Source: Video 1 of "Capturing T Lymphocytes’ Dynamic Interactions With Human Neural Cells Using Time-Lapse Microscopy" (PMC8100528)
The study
The authors set up a co-culture of activated human CD8+ T lymphocytes with primary human astrocytes or neurons, and use time-lapse microscopy to track how the T cells move on these neural cells, with or without inflammatory pretreatment.

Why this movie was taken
It is a control for the imaging conditions, made on the neural cells alone; no T cells or treatment are mentioned for it. Primary human astrocytes, isolated from fetal brain (17-21 weeks) and enriched by passaging, were kept in the microscope incubation chamber at 37°C and 5% CO2. Single bright field panel in grey, with no fluorescent marker shown. One picture per hour for 24 h; the clock at top left reads hours:minutes, 00:00 to 24:00. The movie plays at 5 pictures per second. The file repeats images: about 25 of its 125 frames are distinct. Scale bar 20 µm.

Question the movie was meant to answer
What happens to the shape and viability of the astrocytes, if anything, over a day in the microscope chamber?

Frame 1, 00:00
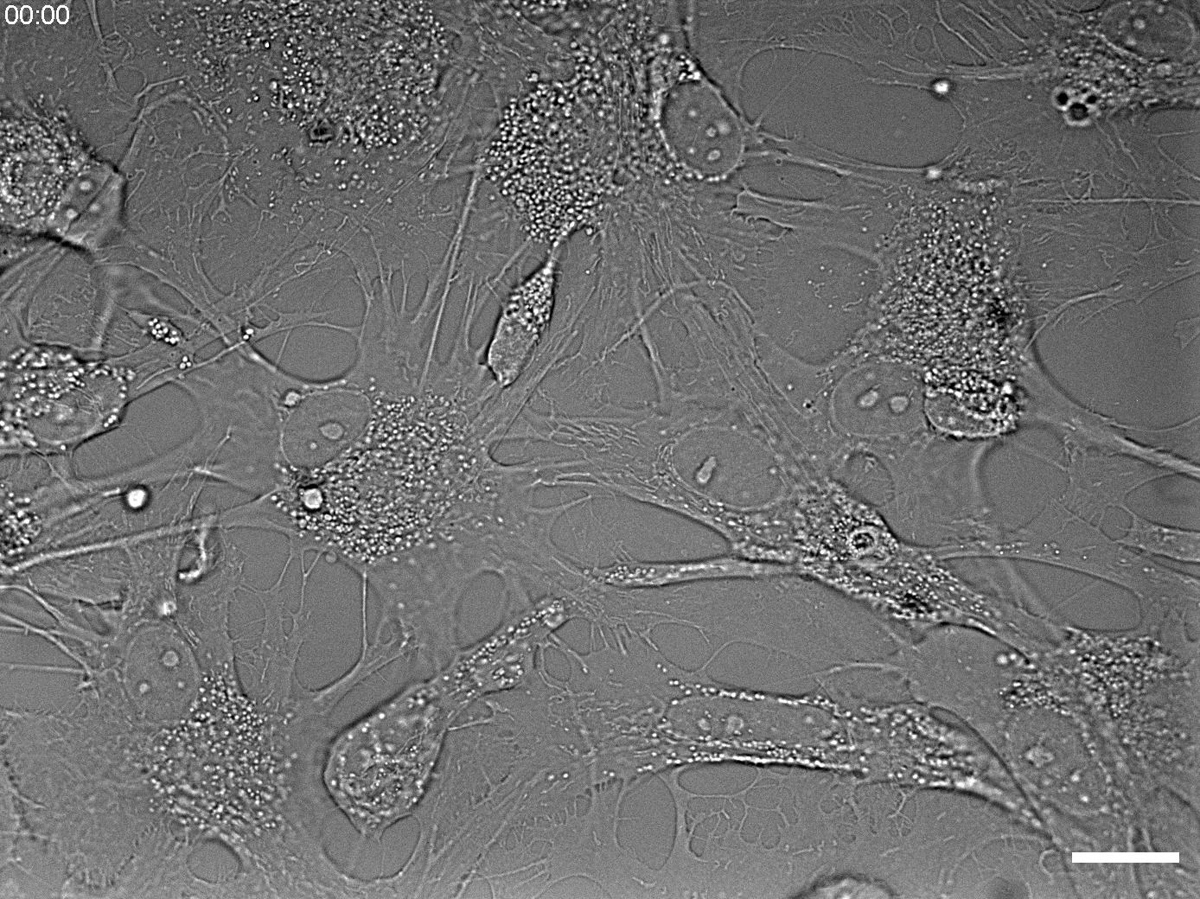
These are primary human fetal astrocytes, adherent glia that in the brain support neurons, buffer ions and transmitters, and respond to inflammation. In culture, they flatten onto the substrate, held by adhesions and an actin and intermediate-filament cytoskeleton, while motors move organelles along microtubules. With no T cells mentioned, this control asks whether a day in the chamber alone makes them retract, bleb, round up or detach, which would confound later damage readouts.

At the start most cells look viable. They are thinly spread and overlap through long processes, and their smooth oval nuclei, nearly 20 µm long, hold distinct nucleoli with no sign of condensation. The concave, arc-like margins around cell-free gaps suggest cortical tension between anchored points, and the straight fibres in the thin cytoplasm are probably actin bundles or retraction fibres. Refractile granules crowd to one side of many nuclei, probably lysosomes, late endosomes and lipid droplets gathered near the microtubule-organizing centre; unlabelled bright field cannot separate these.

The population is uneven: a few cells are narrower and thicker, perhaps migrating, less spread or another cell type, and one carries large vacuoles. Scattered bright round bodies may be debris from earlier death. One frame cannot establish motility or survival.

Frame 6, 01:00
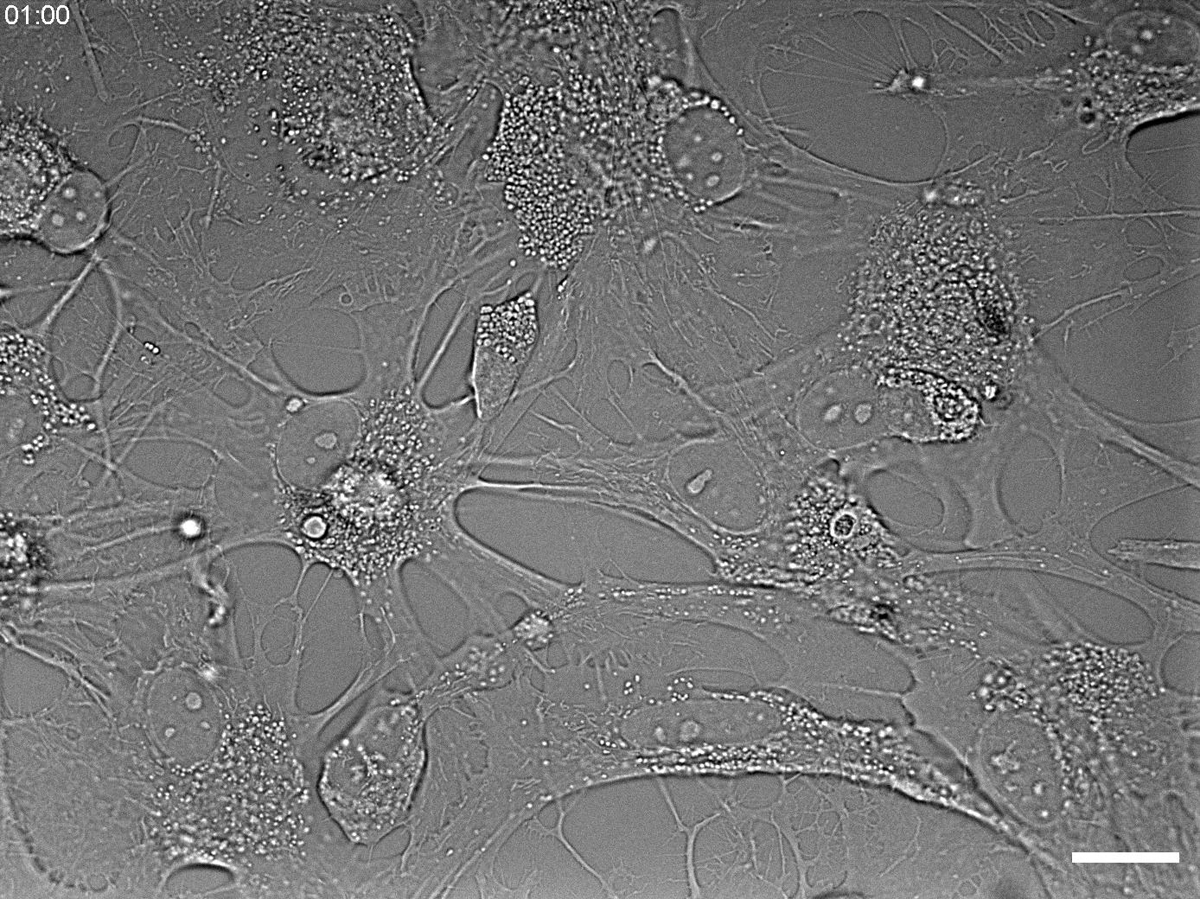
The astrocytes are alive and mechanically active: within an hour they remodel their edges and processes while staying attached. The central granule-rich astrocyte keeps its smooth nucleus and nucleolus, but its margins have become more deeply concave and the gap toward its neighbour has widened. Actomyosin contraction with adhesion turnover probably drives this, though movement of overlapping cells could also help open the gap. Its granules now include a dense, refractile mound beside the nucleus, consistent with dynein-driven gathering or local thickening of the cell.

The small spindle cell has withdrawn the thin tail that ran toward the granular cell above, shifted several micrometres away and broadened. This supports the earlier suggestion that some narrow cells migrate. Elsewhere, the granule-filled crescent beside one nucleus has crept a few micrometres over that nucleus's near edge, so it probably belongs to a separate, overlapping cell; both nucleoli beneath stay in view.

Most visible nuclei remain uncondensed, with no clear blebbing or new detachment, so this local retraction looks like normal remodelling rather than death.

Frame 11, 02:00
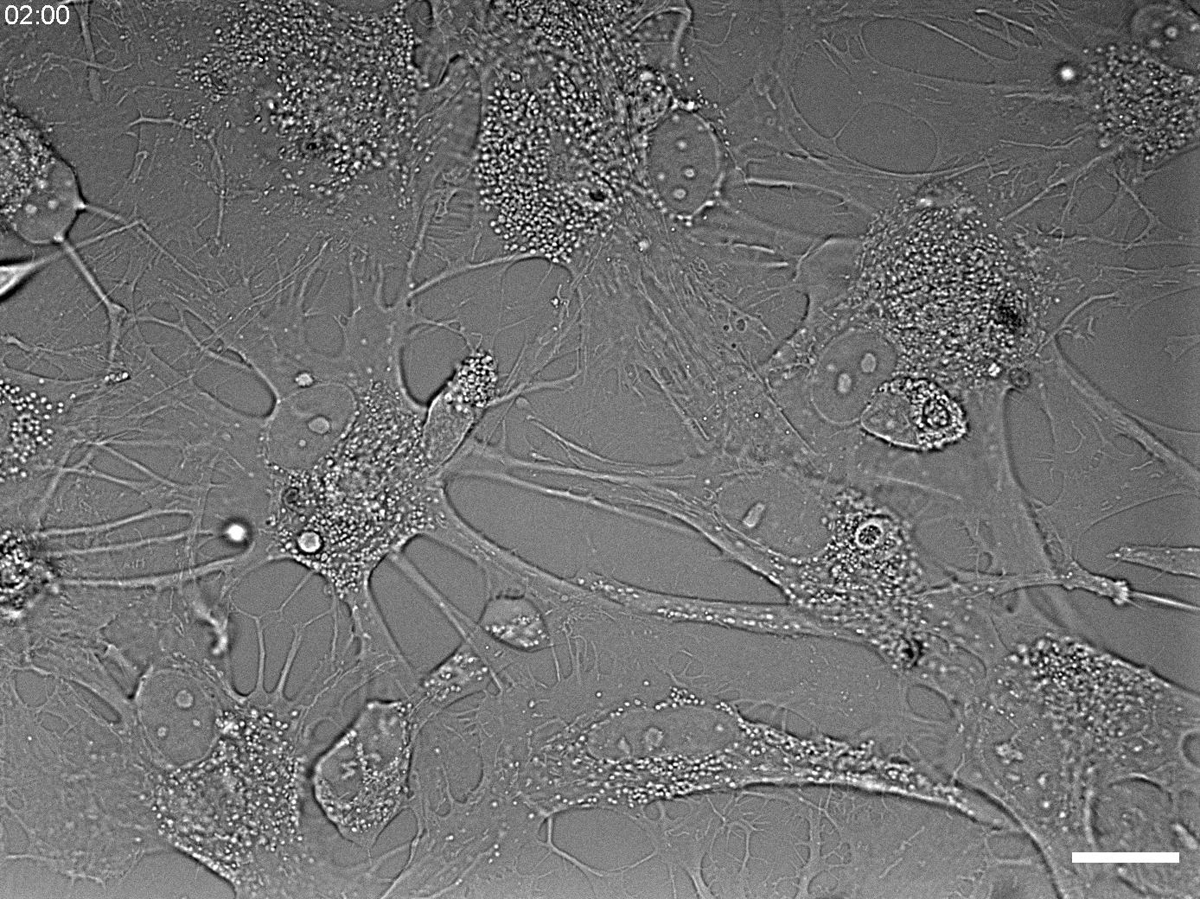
The astrocytes keep moving and pulling on one another without signs of death. The central cell's right-hand neighbour has carried its nucleus about 10 µm farther away, elongating the gap while their shared strands persist. This probably reflects translocation under actomyosin tension rather than simple collapse. At the left edge, the astrocyte has drawn its body back, leaving thin, taut strands that probably mark adhesions not yet released. At the upper right, another has withdrawn its long process and become more compact.

The refractile mound in the central astrocyte has dispersed into an even field of granules beside an intact nucleus, so it was transient; local thickening or an overlying body now fits better than lasting dynein-driven gathering. The small spindle cell has moved another 10 µm or so and now abuts this astrocyte, its granules concentrated at the rear, strengthening the case for migration. The vacuolated crescent is now a compact, sharply bounded body, again consistent with an overlapping cell. Visible nuclei remain uncondensed.

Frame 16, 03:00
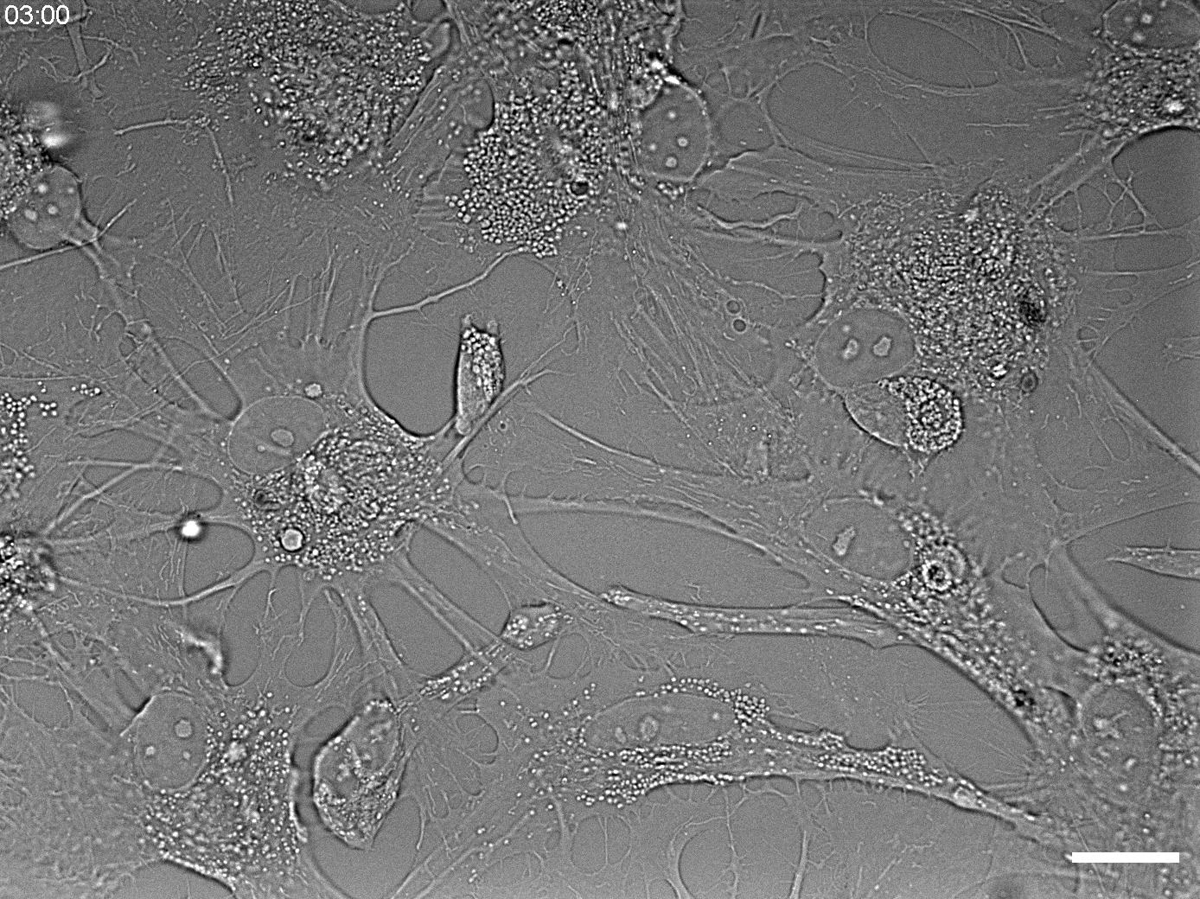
The astrocytes are migrating while staying attached, and their links are being remodelled at different rates. The central cell's right-hand neighbour has carried its nucleus, vacuole and granules about 15 µm farther away, faster than in the previous hour. Its lower process now ends in a blunt, granule-containing tip where a continuous strand had reached the central cell, while the upper strands persist. This fits a trailing process being drawn in by actomyosin as its rear adhesions release, though a separate overlapping cell cannot be excluded.

At the left edge, the astrocyte's tight, pointed margin has relaxed and a broader process now runs toward the central cell, so its earlier drawing back was reversible. The small spindle cell has slid off the central astrocyte into the widened gap, with granules now along most of its length, so the earlier rear cluster was not a stable polarity.

The compact body beside the upper-right nucleus has repacked its contents into a smooth part and a granular part, which strengthens the separate-cell reading. Clearly visible nuclei remain uncondensed, with no convincing blebbing or death.

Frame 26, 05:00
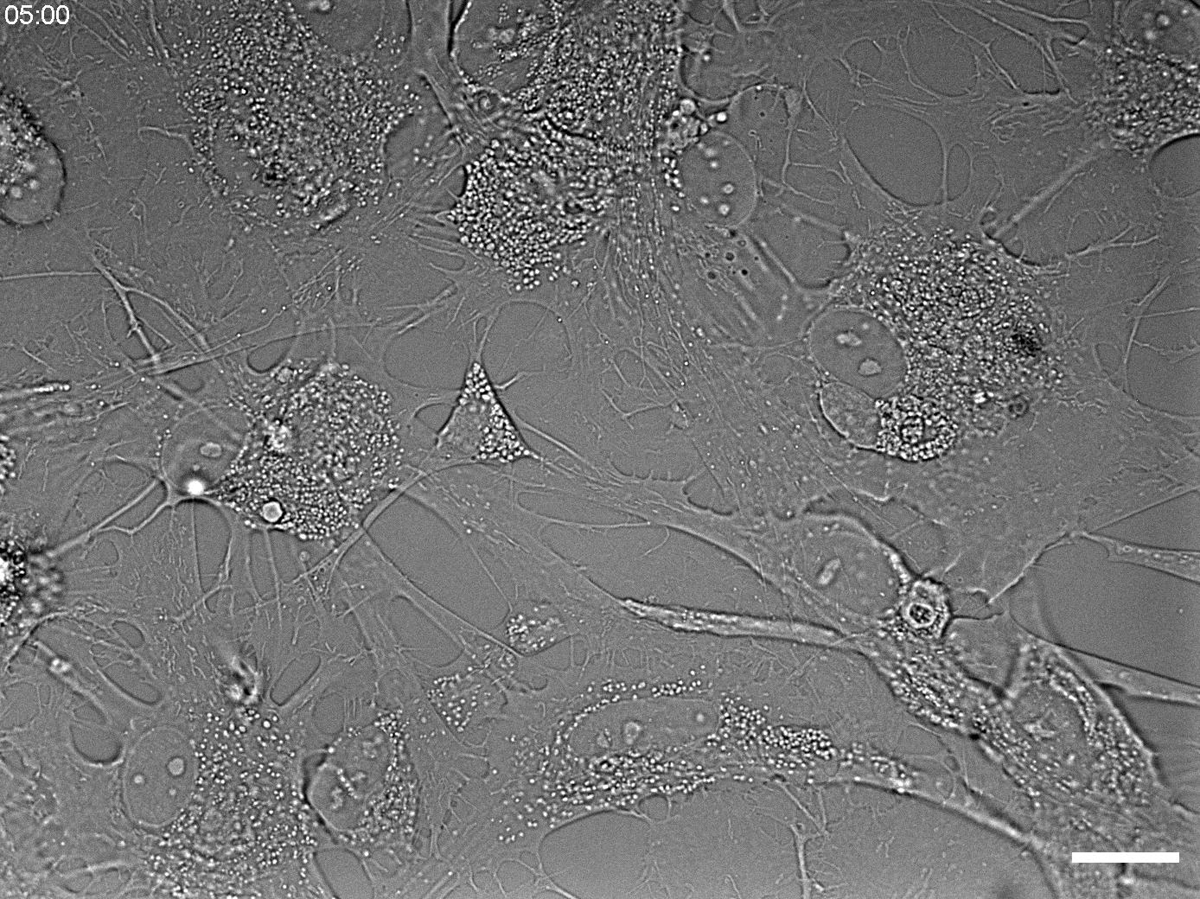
The astrocytes keep migrating, but each changes speed and shape independently, with no sign of shared decline. The central astrocyte has carried its nucleus about 15 µm toward the left, while its granules have gathered into a dense, rounded field behind it. This probably reflects cytoskeletal pulling on the nucleus and repacking of the organelles, since both look intact. The upper-left cell has moved away and lost its link to this astrocyte, leaving a thin branched strand that resembles retraction fibres.

The small spindle cell has become tripolar, then largely stayed in place, so it probably switched from moving to anchoring by short processes. The thick cell at lower left has flattened, exposing its nucleus, which argues against rounding before death.

The right-hand neighbour has stopped moving away, and its blunt process has barely shortened, weakening my earlier reading of it as a retracting rear. Visible nuclei remain uncondensed, without clear blebbing.

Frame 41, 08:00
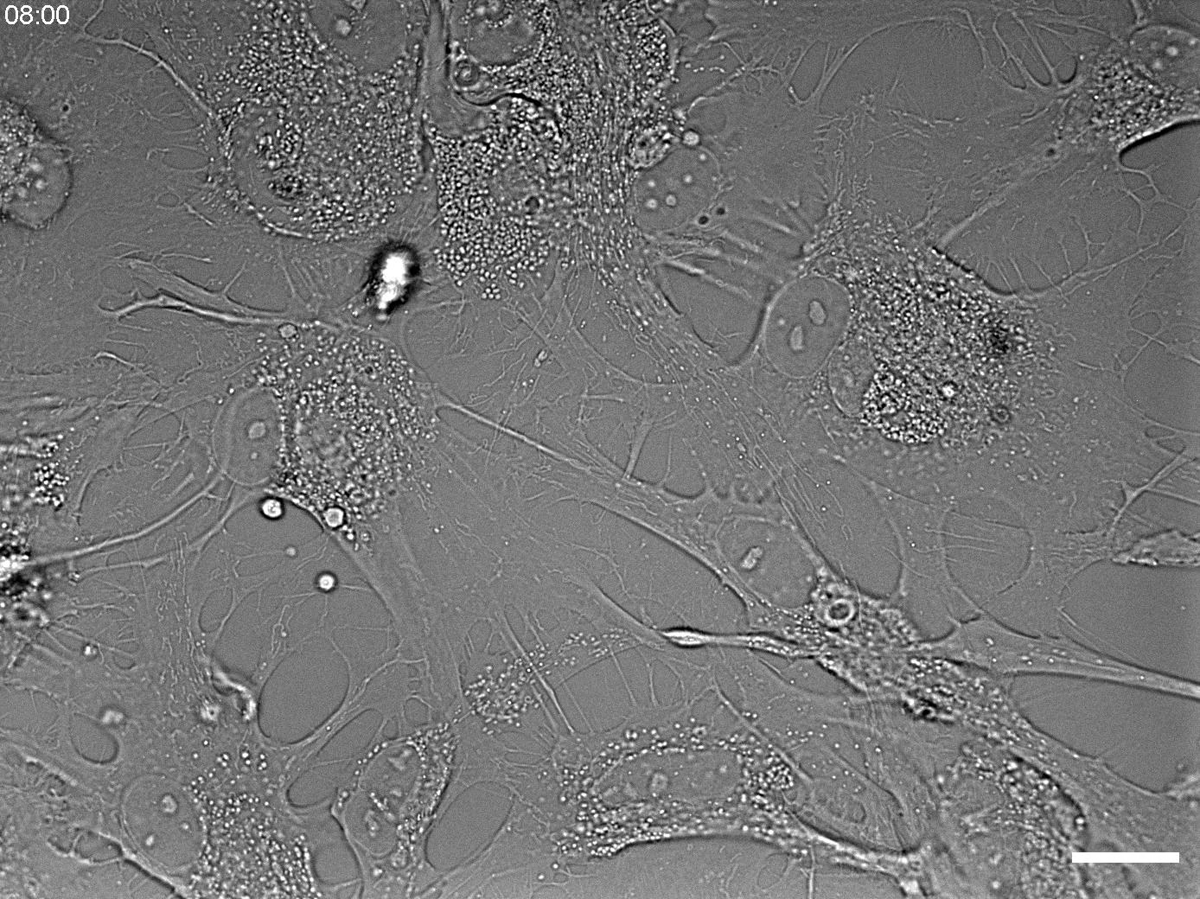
The small tripolar cell has probably lost its spread attachment and rounded up, the first possible sign of cell damage. Between 05:00 and 06:00 it vanished, and a compact, highly refractile body appeared close to where it had been. That body lay over the central astrocyte's granules at 07:00, then nearly 30 µm away by 08:00. Detachment, early apoptosis, mitotic rounding or a switch to amoeboid crawling could explain this, but with hourly frames the two may even be unrelated. No daughter cells have appeared, and the anchoring I inferred earlier was at most temporary.

The well-spread astrocytes remain active. The right-hand neighbour carried its nucleus and vacuole about 30 µm back toward the central cell by 07:00, then gave up roughly half that distance, which suits a changing balance of contraction and adhesion. A taut strand now links the two. The central nucleus also moved back, by about 10 µm. Their nuclei stay smooth with clear nucleoli, so any death looks confined to one small cell.

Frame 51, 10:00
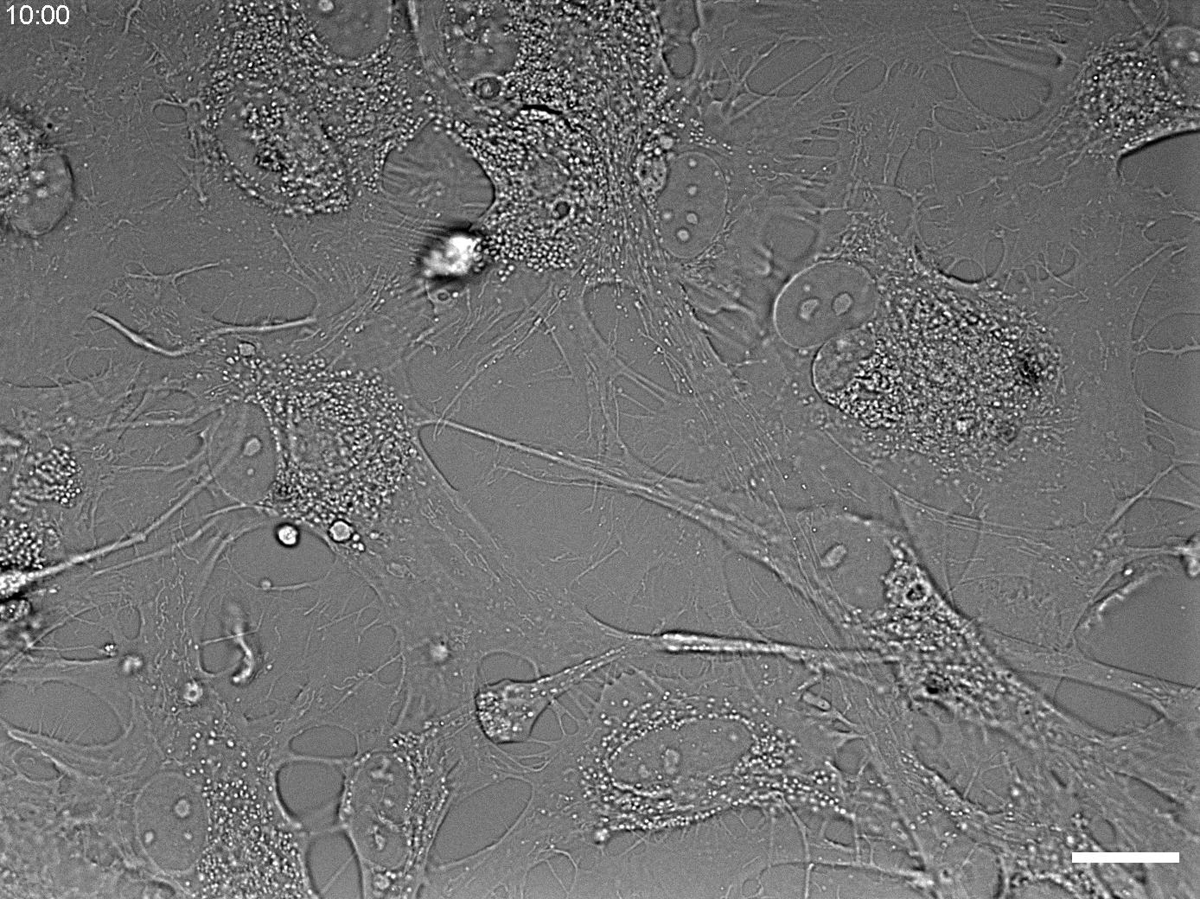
The astrocytes remain alive and keep redistributing tension, releasing some contacts while holding others. The right-hand neighbour has again moved its nucleus and vacuole together about 14 µm from the central cell, mostly after 09:00. Their linking strand stretches but holds while the central nucleus barely moves, so the neighbour is probably translocating along an anchored process. The upper-right cell has pulled in the process that reached the large granular cell, which was already shorter by 09:00. The two upper granular cells have parted, opening a concave gap.

Below the central cell, a flat granular patch became two sharply edged lobes, then one rounded lobe on a tapering stalk. Local contraction of a thin process, perhaps the neighbour's, could do this, as could a separate small cell.

The refractile body paused, then shifted about 12 µm without dividing; its fate stays unresolved. Visible nuclei remain uncondensed.

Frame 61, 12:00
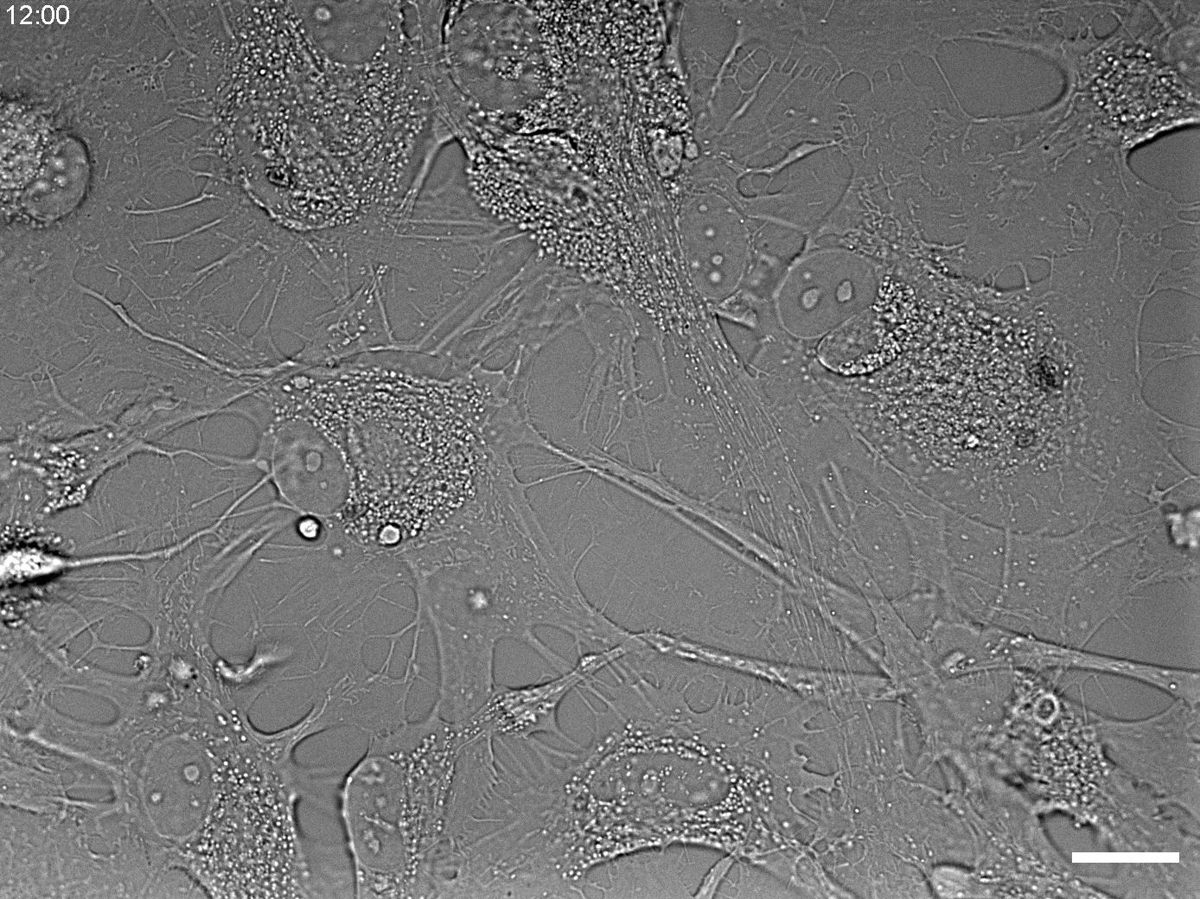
The astrocytes remain migratory, and the tethered pair now moves in roughly the same direction. The right-hand neighbour had carried its nucleus and vacuole about 25 µm by 11:00, then slowed. The central nucleus followed by roughly 10 µm, mostly in that first hour, so their separation grew by only about half the neighbour's travel. Their strand persists, so tension through it may have pulled the central cell, although independent crawling would look similar. The round bodies at the central cell's lower edge lagged, each shifting only about 3 µm by 11:00, so they are loosely coupled to the nucleus.

The stalked lobe below has flattened into an angular patch and sent granular swellings along the strand toward the neighbour. This favours a remodelling process over a small round cell. The upper granular cell has spread its granules some 13 µm down its fibre bundle, probably by transport or cytoplasmic flow.

The refractile body jumped about 20 µm by 11:00, then disappeared; it could have respread, floated off or disintegrated. The left-edge cell has become more compact and refractile while keeping its process, so rounding is possible there. Clearly visible nuclei remain uncondensed.

